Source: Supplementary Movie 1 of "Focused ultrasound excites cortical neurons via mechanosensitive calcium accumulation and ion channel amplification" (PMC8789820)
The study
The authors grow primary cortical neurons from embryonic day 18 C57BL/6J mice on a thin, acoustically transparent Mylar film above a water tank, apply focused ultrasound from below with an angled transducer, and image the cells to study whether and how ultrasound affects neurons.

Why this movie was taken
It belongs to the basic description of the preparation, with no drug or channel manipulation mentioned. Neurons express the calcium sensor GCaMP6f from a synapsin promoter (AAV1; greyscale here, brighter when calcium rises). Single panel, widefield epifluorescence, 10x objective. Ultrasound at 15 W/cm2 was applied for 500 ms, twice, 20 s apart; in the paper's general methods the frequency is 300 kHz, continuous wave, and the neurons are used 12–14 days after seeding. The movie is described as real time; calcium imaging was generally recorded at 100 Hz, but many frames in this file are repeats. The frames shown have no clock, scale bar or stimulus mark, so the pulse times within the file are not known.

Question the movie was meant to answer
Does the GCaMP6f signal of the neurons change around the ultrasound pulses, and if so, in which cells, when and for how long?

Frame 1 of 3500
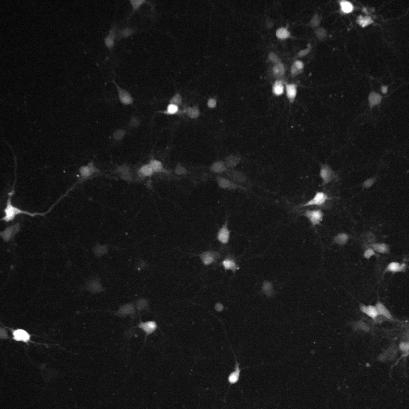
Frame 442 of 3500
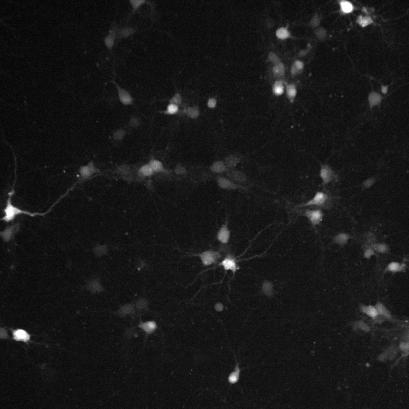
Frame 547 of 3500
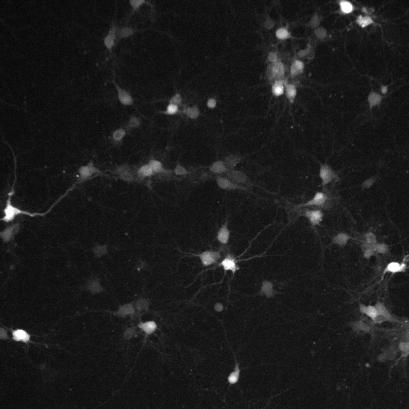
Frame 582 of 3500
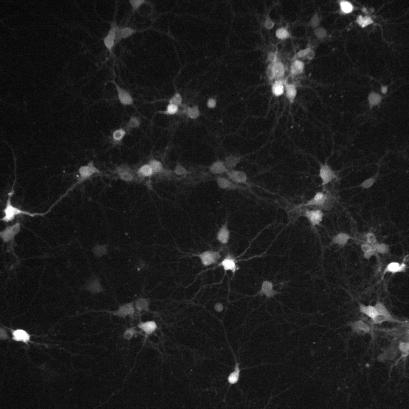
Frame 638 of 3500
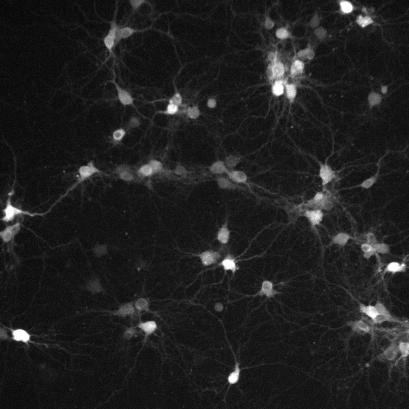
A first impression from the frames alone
One neuron loses calcium through the first response, then saturates after the second. Seen: the tapered soma is bright in frames 1-300, is dimmer by 442-500, and keeps dimming through 547-699 while dendrites and neighbours around it fill. It stays grey until 2496, then fills its soma and thick dendrites to apparent saturation by 2695-2801. A second soma touching it becomes distinguishable after the first pulse (699-1016). Opposite outcomes in one cell under the same stimulus argue against uniform, obligatory calcium entry through the membrane. Inference: activity before frame 1 may have left it refractory or inhibited at the first pulse, and rested by the second.

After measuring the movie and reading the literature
One neuron skips one ultrasound pulse, answers next
One cultured neuron, already fading from earlier activity, showed no clear response to the first ultrasound pulse but a full one to an identical pulse 20 seconds later; such occasional skips occur in a minority of cells and one is already plotted, without comment, in the source paper.

What cannot be tested comes first: there are two pulses, one movie and clipped 8-bit data, with no voltage or inhibition measured. The reason this neuron skipped a pulse is therefore open.

The skip itself is real. The tapered neuron right of centre is bright at the start, fades through the first pulse while neighbours fill, and then fills to the display ceiling after the second. Pulse labels occupy about frames 493-541 and 2497-2539; drift is negligible.

'Loses calcium through the response' needs correcting. The fall starts before frame 1 and follows a decay of about 8 s; after the pulse the soma sits slightly above that curve. The pulse did not drain calcium; it failed to add much.

Overlap could hide a small rise. The soma has a kink of 11-15 grey levels, within the 20-level rise of haze. Its own dendrite, clear of neighbours, drops from 4.8 to -1 relative to its flanks after pulse 1 but rises from 4.5 to 37 after pulse 2. Source extraction failed because of clipping.

In the field, 35 of 37 measurable somata responded to pulse 1 and 27 of 34 to pulse 2. Of 32 measurable at both, 23 responded twice, 7 only to the first and 2 only to the second. Refractoriness is not supported as a rule: 14 of 15 fading somata answered pulse 1, as did 21 of 22 others. But only two cells failed there, so the test is weak. At pulse 2 failures lean toward cells still decaying, 4 of 14 against 3 of 20 (p 0.41), and a higher baseline went with smaller responses, possibly from clipping. Against it, four cells with quiet or restored baselines also failed. For this one neuron refractoriness stays possible.

The source paper already contains the phenomenon. Figure 1c appears to show this cluster, with the dimming cell. Figure 3a plots another neuron that answers pulses 1, 2, 3 and 5 but gives a small bump, from baseline, at pulse 4; the passages citing it discuss only TTX. Figure 2c shows three of three responses, and reviewer and authors stress uniformity, so skipping should not be overstated.

The best reading is an occasional skipped burst. That amplification is the step that fails is inference. It counts against a large uniform calcium entry, not against the authors' small entry plus amplification. Heterogeneous neuronal sensitivity is also reported in vivo. What remains is a field count and a test worth doing: long pulse trains scored per cell in raw data.

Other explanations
1. Refractory or inhibited after this cell's earlier activity (first reader): about 20% for this one cell. For: it was falling at pulse 1 and rested at pulse 2; at pulse 2 failure leans toward cells still falling (4 of 14 vs 3 of 20, p 0.41); rho -0.41 between change in baseline and change in response. Against: 14 of 15 falling somata responded at pulse 1; among all ROIs falling cells responded more (rho -0.30, p 0.018); four rested cells also failed (1 at pulse 1, 3 at pulse 2). Not supported as a rule, not excluded for this cell.

2. Small first response hidden by overlap and decay: about 10%. For: soma kink +11, trend-corrected +15. Against: dendrite did not rise above flanks; haze is as large.

3. Slow history over 20 s or more: about 7%. For: all 7 pulse-2 failures responded at pulse 1, and both pulse-1 failures responded at pulse 2. Against: 23 of 32 responded twice; two pulses cannot test this.

4. Second rise a coincident spontaneous burst: about 2%. Onset 51 frames after the label, population median 48.

5. Drift, focus or illumination: about 1%. Drift at most 0.25 px; neighbours move in opposite directions.

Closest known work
Nearest: PMC8789820 itself (opened). Same preparation and apparently the same cell in Fig. 1c; Fig. 3a already plots a single neuron skipping one pulse and recovering. What is left: a field count in this movie (9 of 32 cells skip one of two pulses) and a weak test against prior calcium.
PMC11381926 (opened in passages): mouse cortex in vivo, GCaMP7f, 20-trial heatmaps per neuron, 'highly heterogeneous' sensitivity among neurons. Differs: pulsed ultrasound in vivo; no test of skipping against preceding calcium in the passages read.
Not opened, search abstracts only: PMC7973721 (excitability hours after ultrasound), PMC3010997 (history-dependent excitability, no ultrasound), PMC4917736 (model of cell-type-selective excitation or suppression).

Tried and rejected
NMF mixed nucleus, cytoplasm and neighbours under clipping; template regression was collinear and gave a positive second-response coefficient (+0.7) at pulse 1 that I cannot interpret; so the source extraction the first reader asked for did not succeed. An automatic control dendrite followed a soma edge and is not used; the same dendrite at pulse 2 is the positive control. Small steps in failing cells (2-11 grey) exceed dark-patch drift (about 2, SD 1.2-1.6) in only some cells, so obligatory small entry is undecided. An undisplayed pulse before frame 1 as cause of the initial decay is undecided: 18 of 65 ROIs fall before each pulse, 9 shared. My earlier wording, that prior activity does not predict failure, was too strong given 2 failures at pulse 1 and the lean at pulse 2; withdrawn. Bimodality of sizes includes ceiling cells and is not used as proof of all-or-none responses.

